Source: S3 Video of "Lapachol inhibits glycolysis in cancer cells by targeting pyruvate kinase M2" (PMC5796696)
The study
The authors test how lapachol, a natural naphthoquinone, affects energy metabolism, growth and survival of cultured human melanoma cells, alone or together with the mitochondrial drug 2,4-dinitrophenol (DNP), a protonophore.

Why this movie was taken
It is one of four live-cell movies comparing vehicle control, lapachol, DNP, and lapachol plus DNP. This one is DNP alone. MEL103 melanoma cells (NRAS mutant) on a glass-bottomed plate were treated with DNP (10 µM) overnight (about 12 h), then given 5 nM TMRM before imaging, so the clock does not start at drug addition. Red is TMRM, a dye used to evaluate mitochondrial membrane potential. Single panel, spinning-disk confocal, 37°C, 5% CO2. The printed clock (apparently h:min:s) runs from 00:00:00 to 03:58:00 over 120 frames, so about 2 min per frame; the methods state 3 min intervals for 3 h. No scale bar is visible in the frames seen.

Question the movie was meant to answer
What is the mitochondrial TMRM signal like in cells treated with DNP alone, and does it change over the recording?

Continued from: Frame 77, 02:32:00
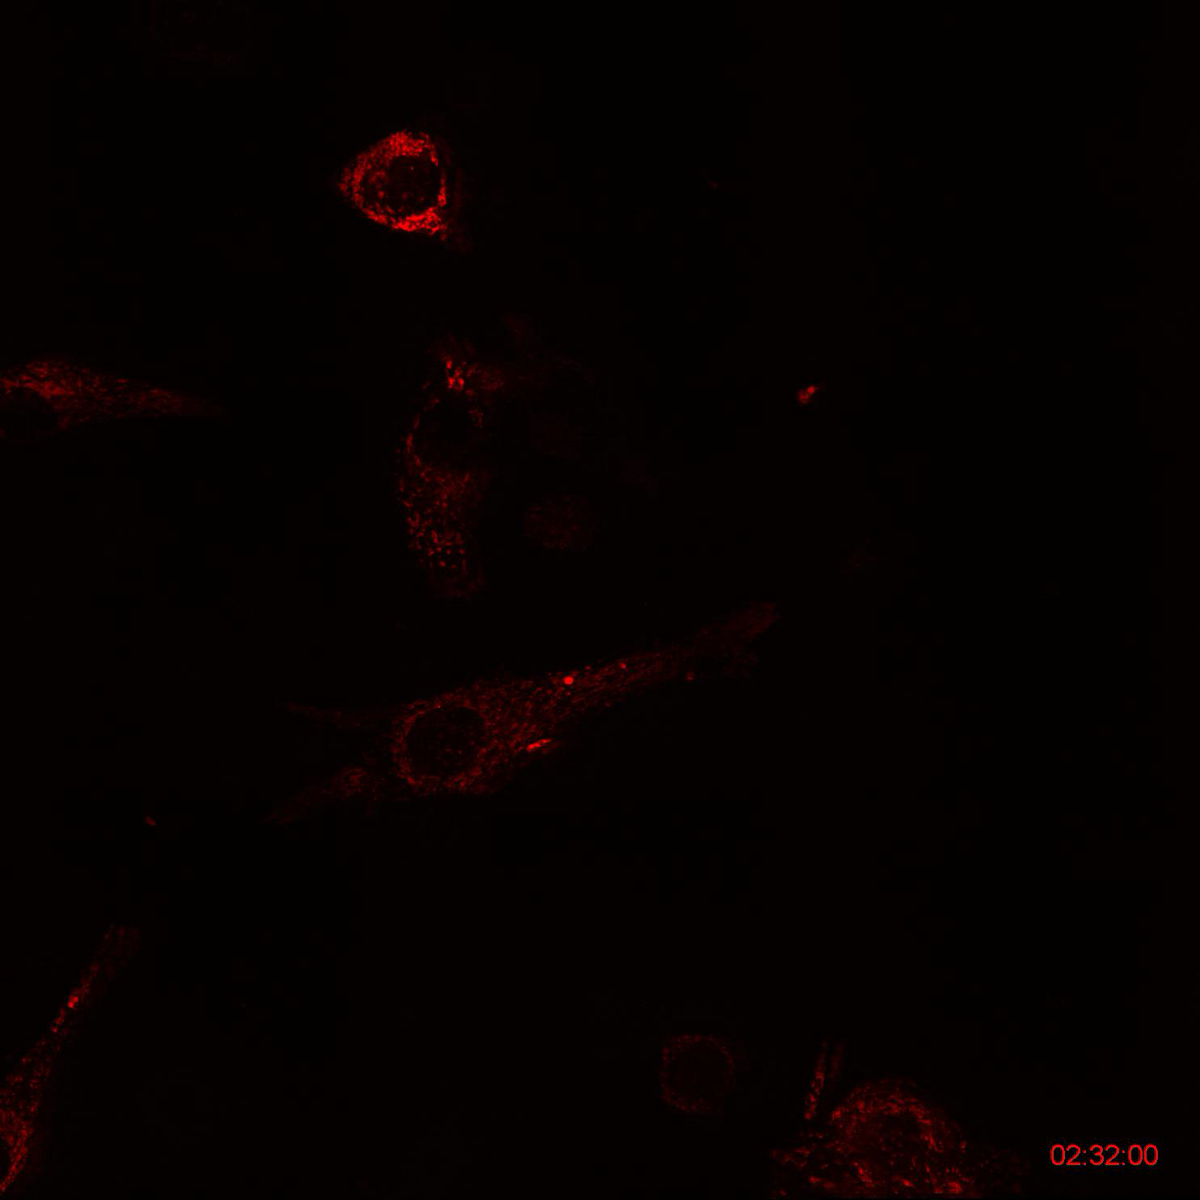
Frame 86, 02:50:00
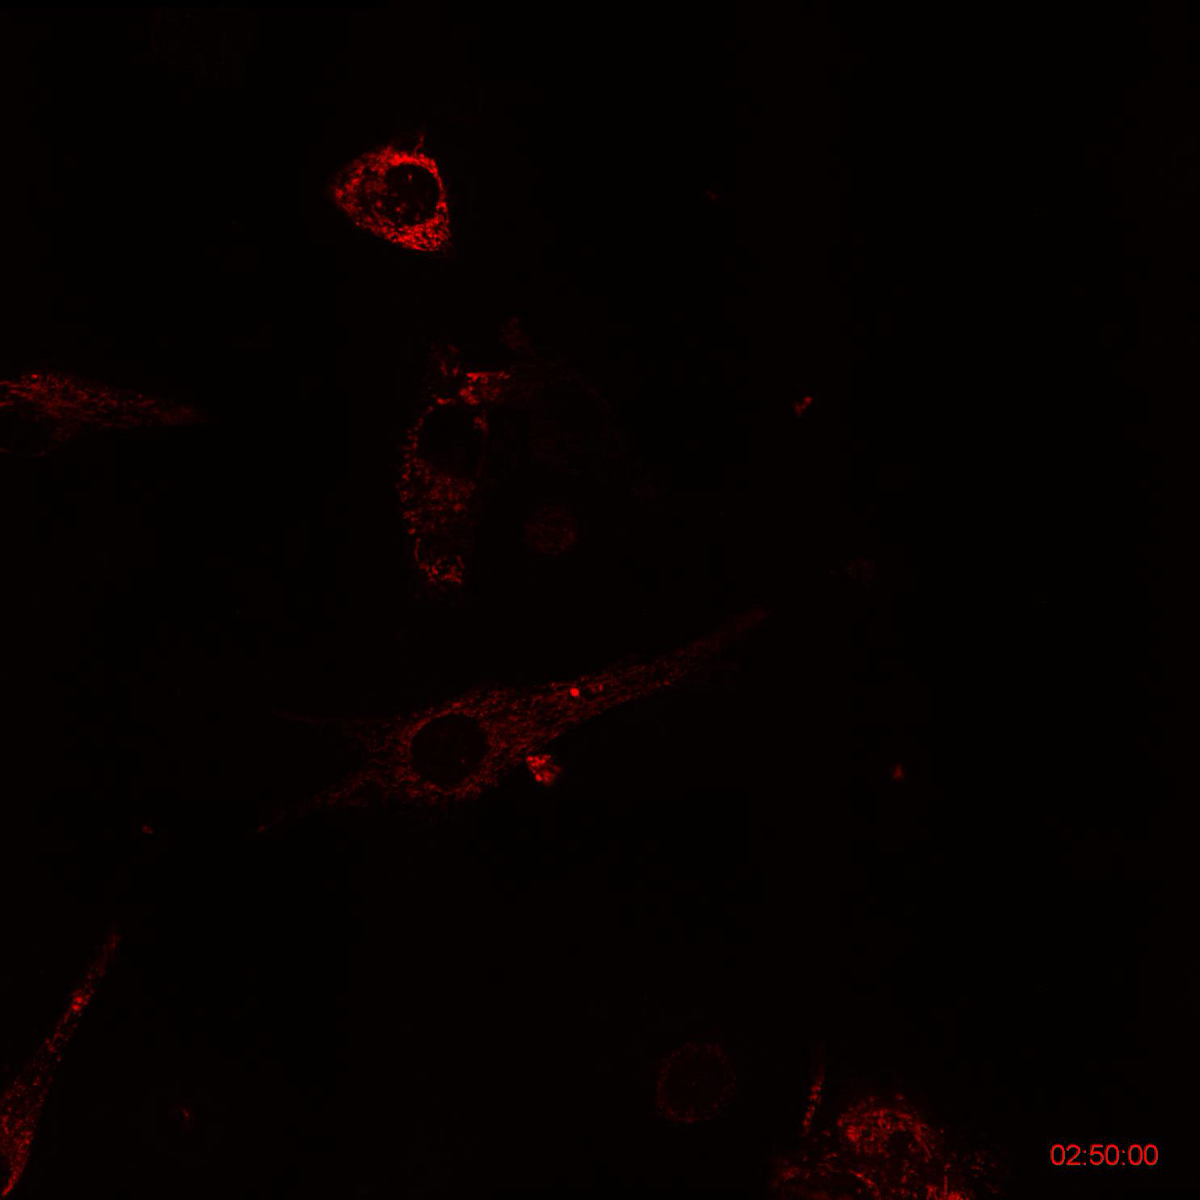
The newly spread cell pulls back into a firmer triangle, so the easing I suggested at 2 h 32 min was temporary. Its sides straighten from about 2 h 38 min, and mitochondria fill the corner that had only a faint tail, probably moving in along microtubules. They form short, interlaced strands there, which weakens the case for fragmentation. A thin TMRM-labelled thread projects beyond the nucleus only at the end; it could be a mitochondrion entering a fine protrusion.

In the broader cell, the cluster beyond the nucleus opens into elongated mitochondria pointing into a side process, next to the pale cell. They are probably being transported outward, although the process was already faintly visible and focus may contribute.

The spindle cell's flank streak becomes an irregular, fan-shaped clump jutting past its edge from about 2 h 40 min. This favours an attached fragment or mitochondria-containing bleb over a single mitochondrion inside the body.

The well-labelled cells retain polarised mitochondria at steady brightness, so respiration still appears to offset DNP's leak there.

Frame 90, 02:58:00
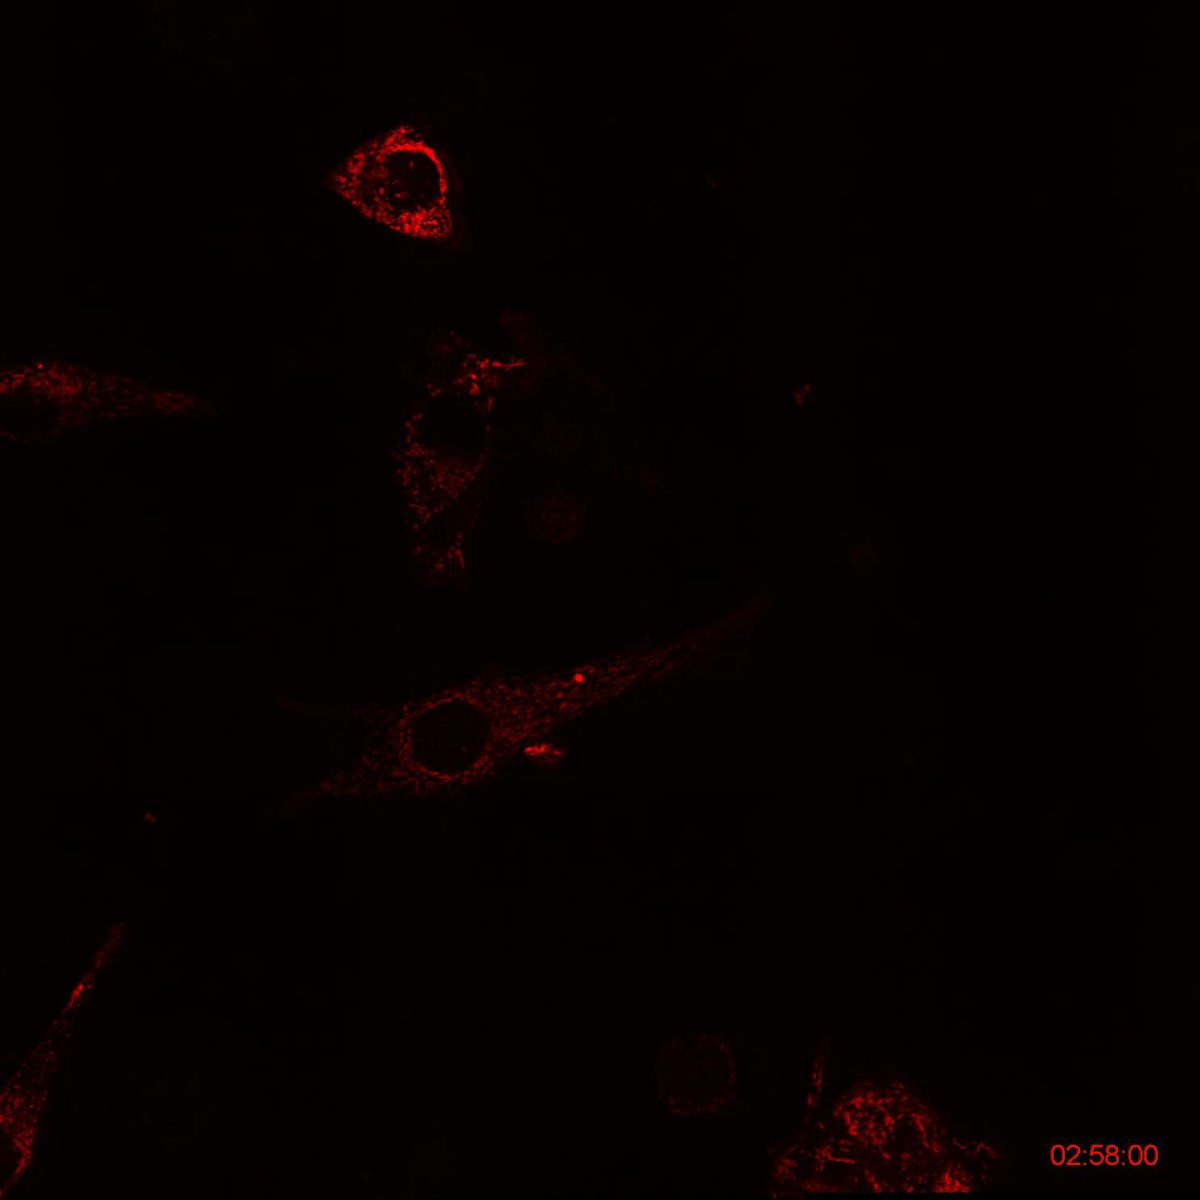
The newly spread cell is building out a third corner beyond its nucleus. The thin mitochondrial thread there fades to a spot by 2 h 54 min, then short strands fill a peak on that side by 2 h 58 min, leaving the dense perinuclear rim as a separate arc. The thread was probably an early mitochondrion entering a protrusion that then widened, with others following along microtubules. The faint TMRM haze outside the straight side persists, so thin cytoplasm probably extends past the mitochondria that I used to trace the cell edge. The spindle cell's nucleus stays sharp throughout, so focus alone is a weaker explanation.

In the broader cell, mitochondria near the side process draw into a longer, narrower line, supporting outward transport. The spindle cell's flank clump flattens, thickens and flattens again, as a flexible attached fragment might, so it shows no progressive blebbing.

The well-labelled cells retain polarised mitochondria under DNP, while the pale cell remains a weak haze.

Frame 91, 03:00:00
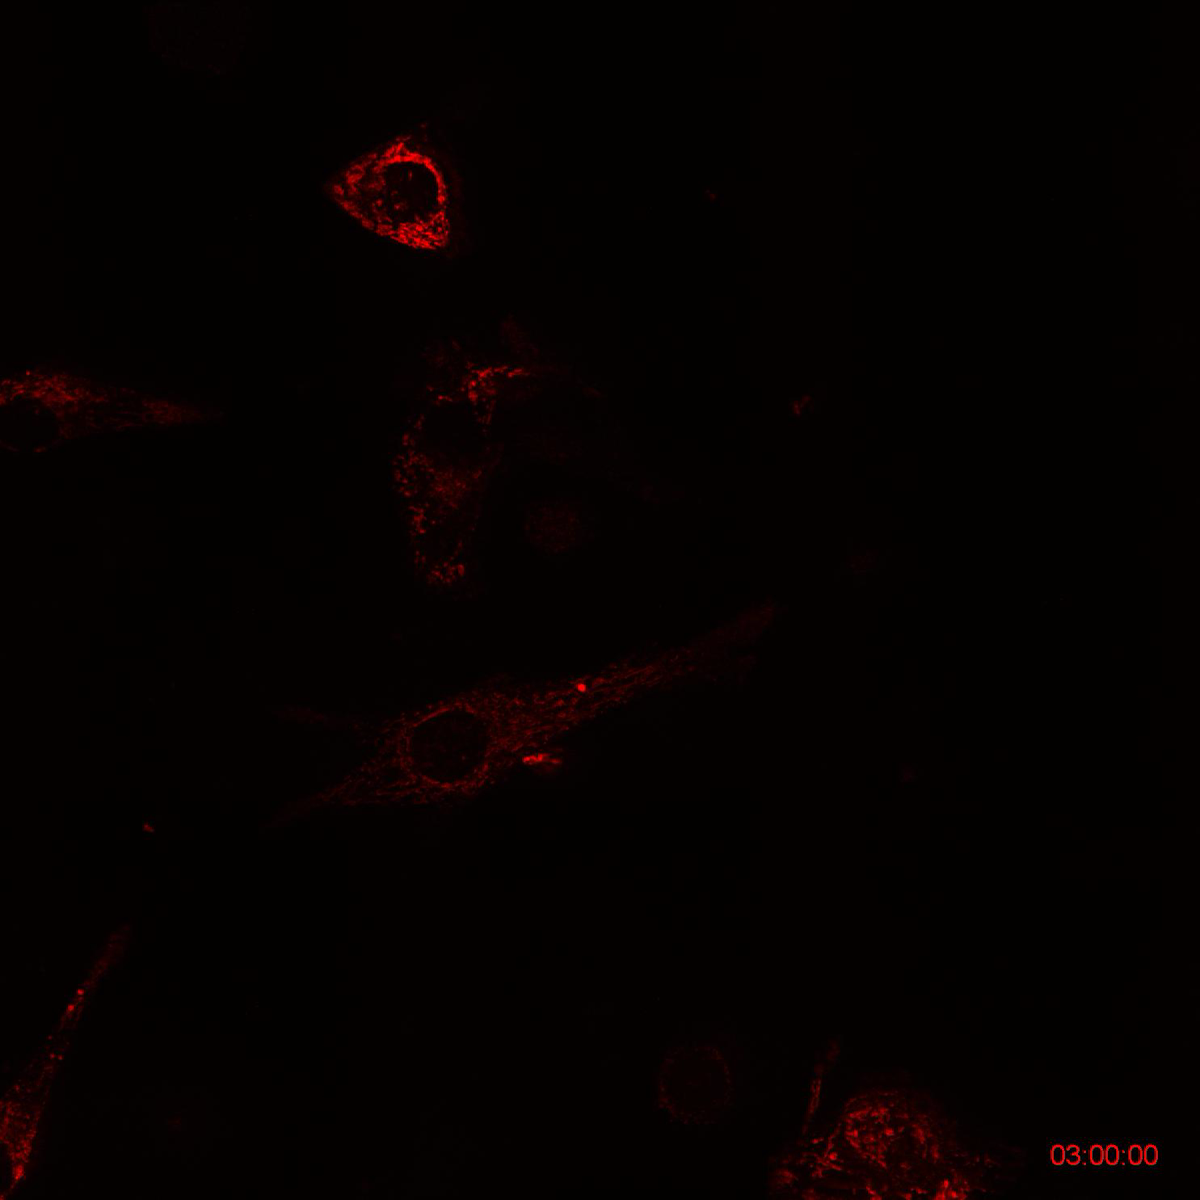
The newly spread cell keeps its third corner, but mitochondria fill it less evenly than at 2 h 58 min. The short strands now converge into a narrower peak close against the perinuclear arc, with a fainter TMRM spot isolated farther out. One reading is that some organelles have slipped back along microtubules while one remains in the thin protrusion. A different section is just as plausible, because the spindle cell's nuclear outline softens while the left-edge cell's nucleus becomes clearer. Continued widening of the corner is therefore not supported over this step.

In the broader cell, the line of mitochondria toward the side process is still there but looks more broken and beaded. That adds nothing to the case for outward transport, and two minutes is too short to call it fragmentation.

The well-labelled cells still concentrate TMRM in their mitochondria at three hours, so respiration still appears to offset DNP's proton leak there. The cells' common shift is field drift.

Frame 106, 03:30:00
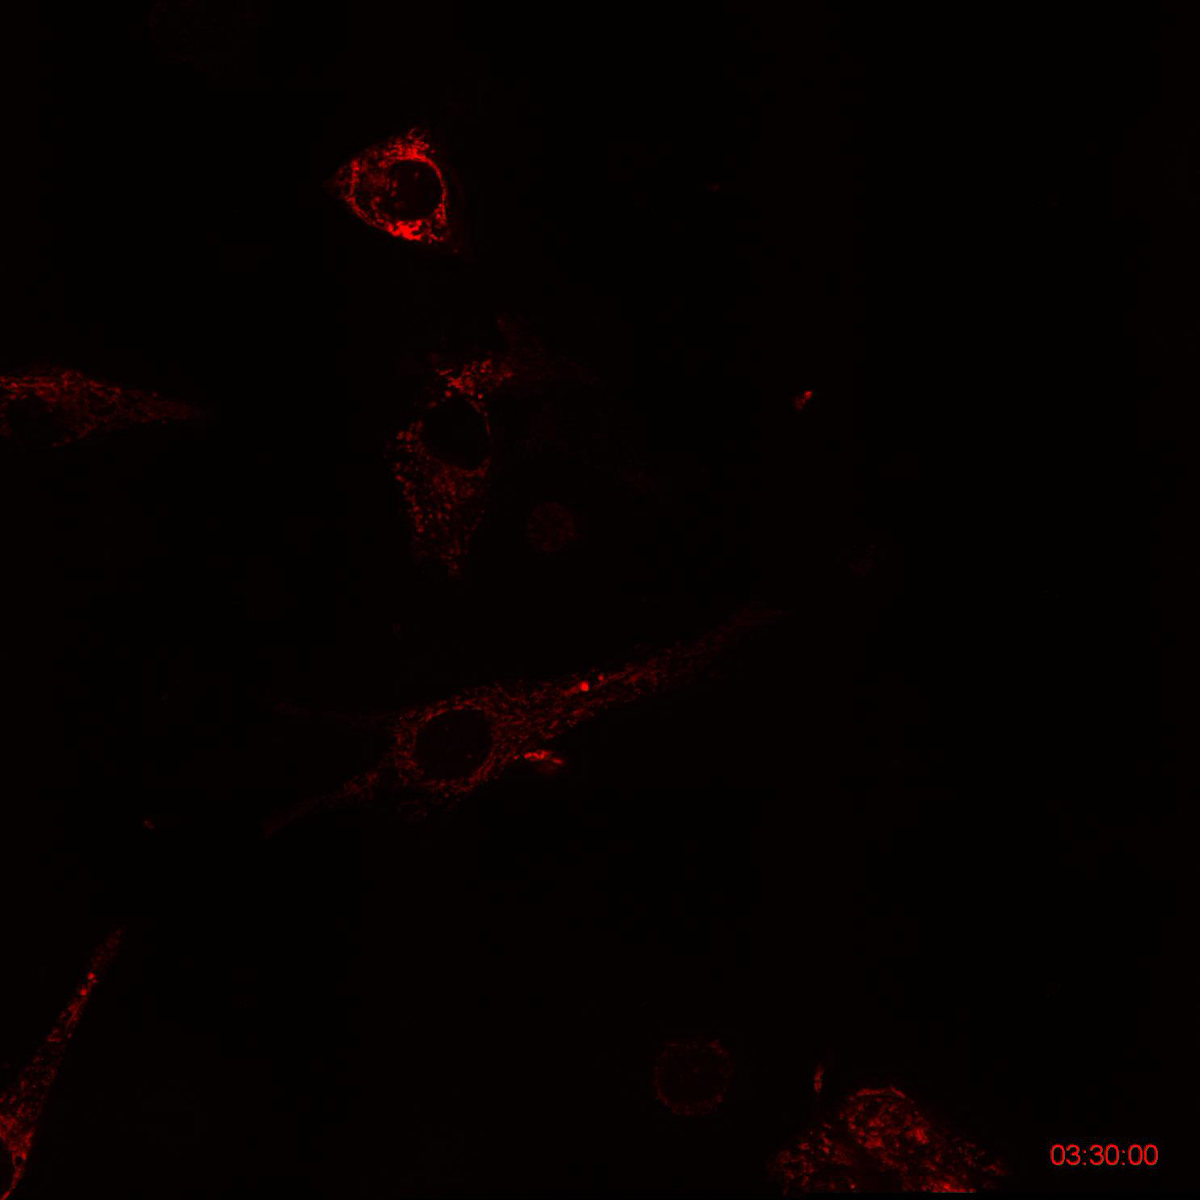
The newly spread cell does establish its third corner. Mitochondria fill it more broadly over these 30 minutes, including curled strands by the end, so the unevenness I noted at three hours was a brief fluctuation. Elsewhere they draw inward: the corner opposite empties into a compact mass near the nucleus, leaving a few spots toward its tip, while at the teardrop's original point an arc now separates the cell body from fainter organelles. Faint TMRM still reaches toward these tips, so mitochondria are probably redistributing along microtubules without the corners retracting. A higher section could exaggerate this, since the spindle cell's nucleus is clearer and its ends fainter.

In the broader cell, the line toward the side process gathers, scatters and regroups beside the nucleus, arguing against sustained outward transport.

The well-labelled cells retain TMRM-loaded mitochondria at 3 h 30 min. The spindle cell's processes dim around 3 h 16 min but recover, and its overall signal stays flat over these 30 minutes, so there is no new depolarisation by DNP.

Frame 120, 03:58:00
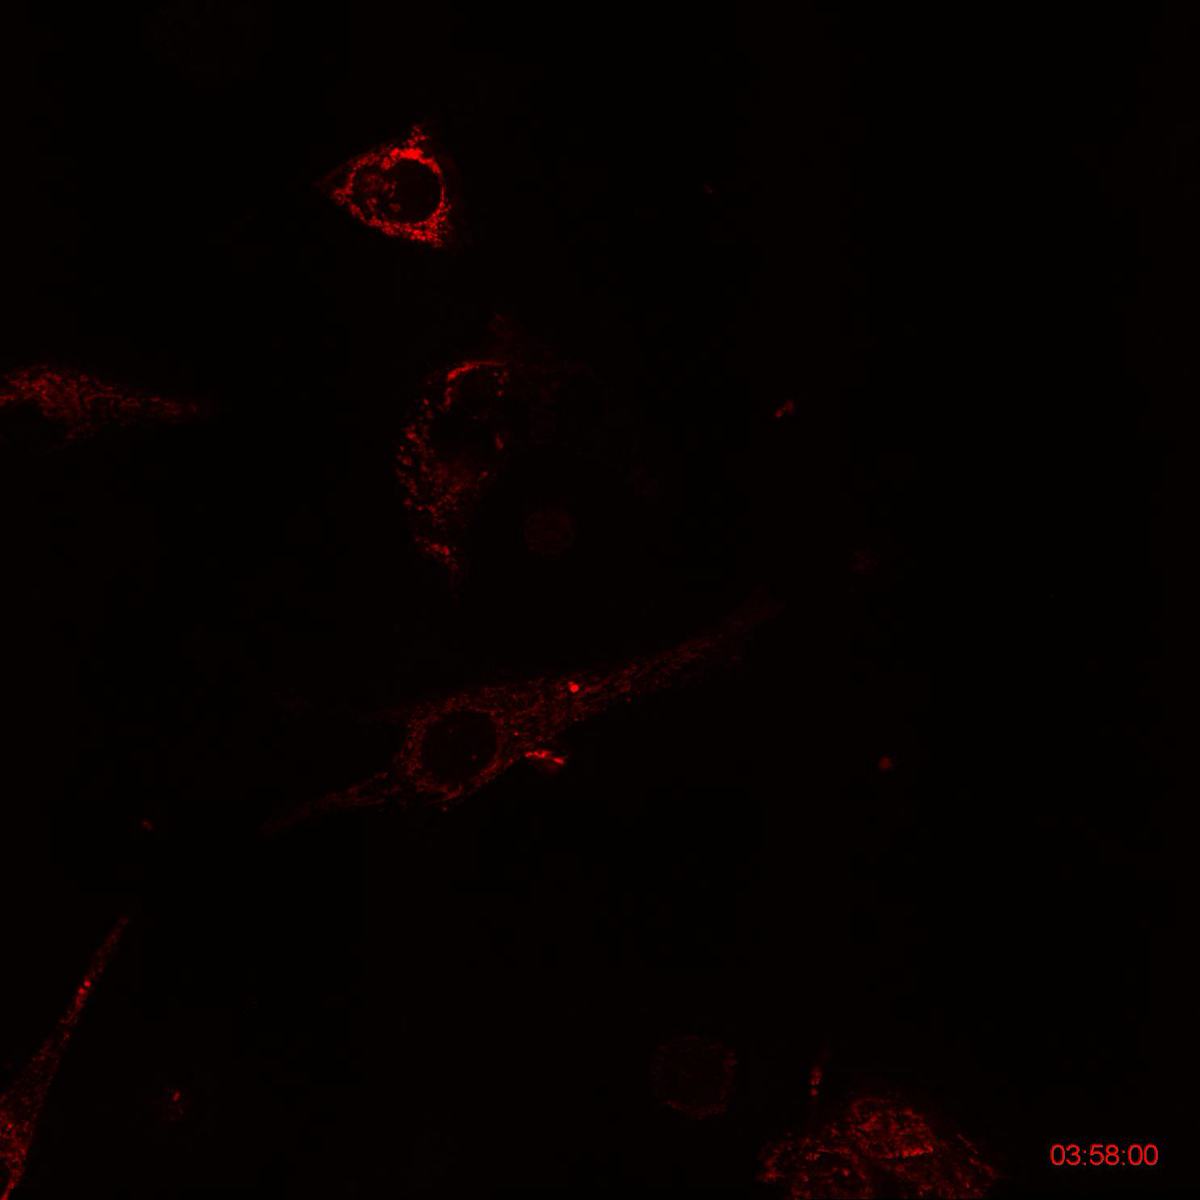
The broader cell's mitochondria move from their crowded clusters toward the cell margin. The cluster beyond the nucleus spreads into a row of dots by 3 h 44 min, then a bright, nearly continuous arc by 3 h 58 min, while dots line the outer side of the body and leave a fainter haze inside. Transport along microtubules or a change in cell shape could cause this; alignment, fusion or a different section could each make the arc. The haze is probably out-of-focus mitochondria, not proof of dye release.

The newly spread cell refills the corner that looked emptied at 3 h 30 min, from about 3 h 40 min, so that inward shift was temporary. Its third corner persists but narrows to a short file of mitochondria, with a dense mass behind it.

The well-labelled cells end with TMRM-loaded mitochondria, and none collapses in nearly four hours of DNP alone. They do not end as bright as they began: the broader and spindle cells finish at about half to three fifths of their starting signal, almost all of it lost in the first 80 minutes, while the spread cell ends at about three quarters. Bleaching, focus and a modest fall in potential remain possible causes. The pale cell never gains clear mitochondrial labelling. Respiration probably offsets the leak in most cells, but not demonstrably in all.

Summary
In these melanoma cells, the respiratory chain pumps protons out of the mitochondrial matrix, and the resulting voltage draws in TMRM. DNP lets protons leak back, which cells can partly offset by respiring faster. After about 12 h of DNP, most attached cells begin with TMRM concentrated in mitochondria (0:00) and end that way (3:58). One spread cell beside the broader cell is an exception: it shows only a weak, mostly diffuse haze throughout. At 0:34 the signal almost vanishes everywhere, but sharp mitochondria return at their previous brightness by 0:36, and the lapachol recording blanks at the same clock time, so this was almost certainly a focus jump.

The well-labelled cells dim together over the first 80 minutes, then level off. Meanwhile they keep remodelling. The rounded cell, which I first thought might be entering mitosis, sends mitochondria past its ring at about 0:26–0:36. It spreads into a teardrop by 1:04 and a triangle by 2:02, roughly doubling its labelled area between 0:22 and 2:58, and redistributes mitochondria among its corners without dividing. The broader cell's mitochondria shift repeatedly, ending along its margin. The spindle cell keeps its shape. Shifting focus accounts for much of the apparent process growth.

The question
With DNP alone, TMRM stays in discrete mitochondria in most cells, brightest in the compact cell and weaker in the spread ones, with no collapse or clear dye release; 0:00, 0:36, 2:32 and 3:58 show this. The signal is not constant. The brightest mitochondria of the spindle and broader cells fall to a little under 60% of the start by 1:18 and to about 50–56% at the end; the cell at the lower left ends near two thirds, and the spreading cell falls to two thirds and partly recovers. The fade continues through repeated focus changes, so focus is not its only cause. The vehicle movie also fades by about a quarter (partly clipped, so a minimum), so bleaching or dye re-equilibration can explain at least part of it; a modest fall in potential is not excluded. The blank frame at 0:34 should not count as depolarisation.

Against the other movies, mean signal within labelled cells at 0:00 is highest in vehicle, then lapachol, then DNP (a little over half of vehicle), and lowest with both drugs (about a third). Vehicle cells also contain many long tubular mitochondria. This suggests that DNP had already lowered the potential, provided the display settings match, which the movies do not state. Cell density and focus also differ, so a full-uncoupling control would be needed. Faster respiration as compensation is inferred, not measured.

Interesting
1. One cell stays pale beside a brightly labelled neighbour (0:00–3:58), including when the section dips toward the glass (0:26–0:32). It may have largely depolarised mitochondria, lie outside the best plane or have few mitochondria. I am confident of the weak signal, not its cause; a few dim cells also appear later in the vehicle movie, so DNP need not be responsible. A potential-independent matrix marker, z-stacks and a viability dye would help.

2. The rounded cell spreads under DNP (0:26–2:02), so its energy supply probably suffices for adhesion and remodelling. I am fairly confident of the spreading, not of its ATP source. Membrane and actin labels, an ATP sensor and glycolysis inhibition, compared with vehicle, would test this.

3. The broader cell's mitochondria are mostly dots early on, while the spindle cell has threads; by 3:58 an arc borders the broader cell. In osteosarcoma cells the network fragments once potential-dependent dye falls below about a third of normal (PMC5346411), so cells may lie on different sides of such a threshold. Confidence is low to moderate because focus drifts. Z-stacks with a matrix marker, plus Drp1 inhibition, would help.

4. The spindle cell carries a bright sphere (clear from 0:22) that moves back and forth along its edge, and a flank spot (from 1:30) that becomes a flexible clump (2:40–3:58). They could be swollen mitochondria, mitochondria being expelled (reported in migrating cells under a low dose of the uncoupler CCCP, PMC9786993), or attached debris. The sphere stays about as bright while the surrounding mitochondria fade by some 40%, which hints that it does not follow their potential, though it is close to saturation. Matrix and membrane labels, a strong uncoupler and correlative electron microscopy could distinguish them.

